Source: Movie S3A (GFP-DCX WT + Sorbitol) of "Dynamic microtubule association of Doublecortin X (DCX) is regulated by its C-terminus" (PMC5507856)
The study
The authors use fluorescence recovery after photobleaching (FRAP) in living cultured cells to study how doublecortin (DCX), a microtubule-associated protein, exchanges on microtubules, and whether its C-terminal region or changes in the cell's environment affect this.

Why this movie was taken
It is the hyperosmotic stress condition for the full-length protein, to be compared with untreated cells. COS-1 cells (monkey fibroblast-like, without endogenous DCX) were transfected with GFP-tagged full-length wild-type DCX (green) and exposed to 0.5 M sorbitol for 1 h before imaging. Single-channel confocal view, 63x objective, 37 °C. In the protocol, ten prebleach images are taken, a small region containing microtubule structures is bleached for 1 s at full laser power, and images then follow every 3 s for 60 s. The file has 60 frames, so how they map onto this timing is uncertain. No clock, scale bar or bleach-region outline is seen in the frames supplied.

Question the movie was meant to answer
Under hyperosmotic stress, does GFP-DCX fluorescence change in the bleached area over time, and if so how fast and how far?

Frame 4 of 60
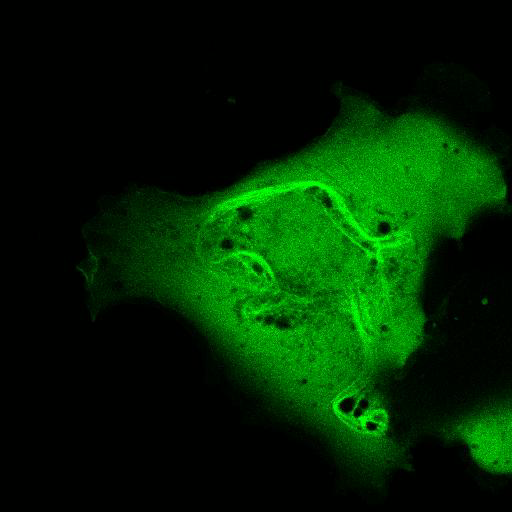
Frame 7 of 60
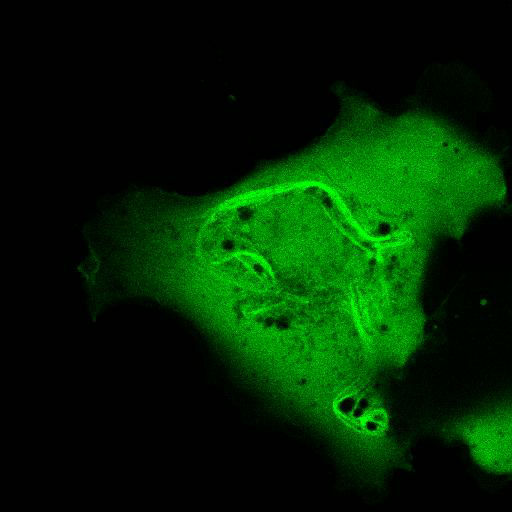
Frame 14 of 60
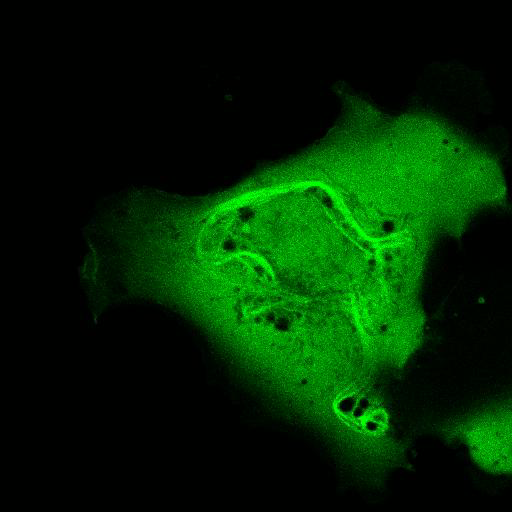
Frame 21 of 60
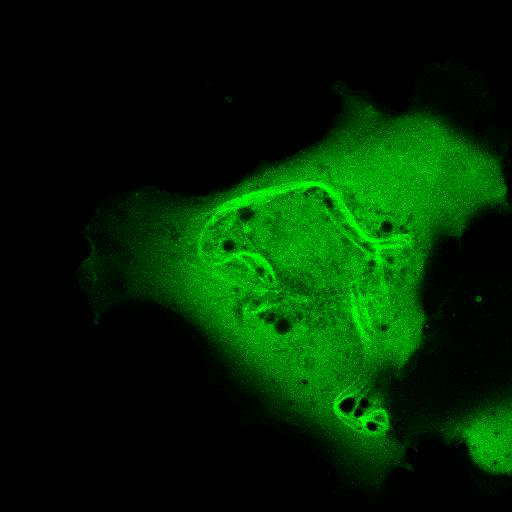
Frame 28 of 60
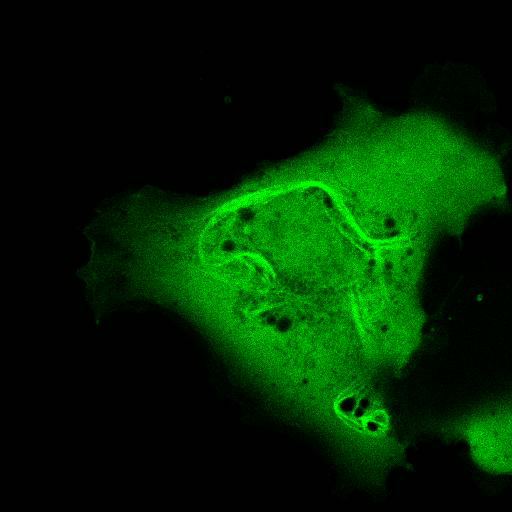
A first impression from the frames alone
Two resting DCX-free compartments leave the cell edge one after the other and run inward along almost the same route. Seen: a pair of small dark compartments sits almost still near the lobe margin in frames 1-14. By frame 17 the first is well on its way inward and the second has just begun to shift. By about frame 20-21 both have left the lobe, and small compartments lie near the arch's end. No resolved DCX-coated bundle lies along the route. Established: paired, directed runs usually mean motor transport, and inward runs in such cells are often dynein-driven along microtubules. Inference: both may use one hidden track, perhaps a fine microtubule with little DCX, that became usable at about the same time for both. Alternatives are that they are physically linked or that local flow carries them. It would be notable if cargo in this crowded, DCX-rich cell preferred DCX-poor microtubules.

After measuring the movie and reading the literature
Two small compartments run inward, one behind another
In one stressed cell, two small dark compartments resting near the cell edge left within two frames of each other and moved quickly inward along nearly the same curved path; this looks like ordinary motor-carried cargo, but no motor or track was seen.

The tests that would settle the cause (tubulin and organelle labels, dynein inhibition, nocodazole with sorbitol) are absent and cannot be run on this movie. What follows is two runs in one cell.

The observation holds. Soluble GFP-DCX is bright enough that membrane compartments appear as dark holes. Two holes about 0.7 um wide rest near the upper lobe's margin for fourteen frames, with mean steps under one pixel. The first begins to shift at frames 15-16, then steps 34, 21 and 28 pixels and reaches the forked end of the arch by frame 20. The second stays until frame 16, moves near where the first had been, then steps 41 and 33 pixels. From frame 18 its positions lie within about five pixels of the first one's route, less than a spot width. A run finder not told where to look picked out both; it found three chains against a shuffled mean of 0.5 and maximum of 2, a modest excess by count. A new dark object then settles beside the large compartment.

Neighbouring structures wander at most about 3.5 pixels, so bulk flow is unlikely; drift and splicing are excluded. Two measurements speak against the second run. Its key link is a 41-pixel jump while a faint spot lies near its old place at frame 19, and the arrival zone was already partly dark. I still prefer two runs, because two strong spots are present at frames 19 and 20.

The source gives both one and three seconds per frame. The bleached patch half-recovers in 2.2 frames, nearer the published 7-13 s at three seconds, though just below it. Net speed is then 1.2-1.4 um/s in the largest steps, faster than median lysosomes in BS-C-1 cells but within the range of dynein-driven endosomes. Dynein on microtubules is therefore likely, by inference. None of five other movies showed runs above the null. Only the nocodazole one was a usable test, and it is one cell without sorbitol.

That cargo chose a DCX-poor track is unsupported: route brightness matches parallel lines. Half a micrometre of agreement cannot separate one microtubule from several. DCX weakens dynein transport in neurons, which keeps the idea possible.

I found no mention in the paper; Fig. S1E was read only as a caption. Repeated use of one track is known in COS cells. This is a clear but single and ordinary example of inward organelle transport.

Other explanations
1. Only A ran; B left focus and A stepped back at f19 (about 15%). For: B dims at f18 (0.28 from 0.43), a faint spot lies at (444,162) at f19, and the arrival zone had earlier dark structure. Against: two strong spots at both f19 and f20; it needs a 12 px reversal and an unrelated spot at (403,219); (444,162) was already faint at 0.89-1.00 in f1-18.
2. Identity swap at f17 (about 5%): needs a 49 px jump by B; still two inward runs.
3. Bulk flow (about 3%). Against: neighbours stay within about 3.5 px.
4. Tether between the two (about 10%). For: 11-14 px apart at rest, sequential start. Against: separation is 16, 38, 48, 40, 17 px at f16-20, so no rigid link; an elastic one is not excluded.
5. Actin or myosin transport (about 5%): speed is unusual; untested.
6. Artefact (under 2%): drift, copies and splices excluded.
7. Laser-triggered release (about 3%): departure 11-14 frames after the bleach and about 270 px, or 29 um, away.
These overlap and do not sum to one.

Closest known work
Nearest, PMC3167862 (opened, passages): GFP-Rab5 endosomes, HeLaM and RPE cells; long inward moves are 85-98% dynein-dependent, in fast bursts. Same: rapid inward runs. Differs: labelled cargo, no DCX, no osmotic stress. Left as new: only the setting, two unlabelled compartments leaving in sequence on one route in one DCX-overexpressing, sorbitol-treated cell.
PMC2749942 (opened, passages): COS cells; kinesin-1 prefers a subset of microtubules; multiple KIF17 events on one microtubule. Same: repeated track use. Differs: tracks identified, single motors.
PMC5482975 (opened, passages): BS-C-1 endolysosomes on resolved microtubules. Differs: tracks resolved.
PMC3908945 (opened, passages): BS-C-1 lysosomes, 0.52 and 1.3 um; median retrograde 0.56-0.60 um/s, wide spread. Same: size range. Against a simple match: slower than these runs.
PMC9799976 (opened, passages): DCX lowers dynein-microtubule binding and retrograde velocity in neurons. Relevant to the DCX-poor idea; not a demonstration of track choice in the passages read. It also predicts slower inward transport with DCX, which these fast runs do not show.
PMC3549492 (not opened, abstract): DCX promotes Kif1a transport.

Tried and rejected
DCX ridge or gap along the route: none found; no positive control, so it does not exclude a single microtubule. A first transient-event count mixed in noise and flicker and was not used. A recursive run finder gave no output; replaced by a dynamic-programming version with a shuffle null. Its third main-movie chain (f48-52, (430,225) to (360,210)) lies in a dense area and is not claimed. In my first draft I gave neighbour motion as under 3 px and the bleach distance as 230-270 px; the numbers in a check and a check give up to about 3.5 px and about 270 px.

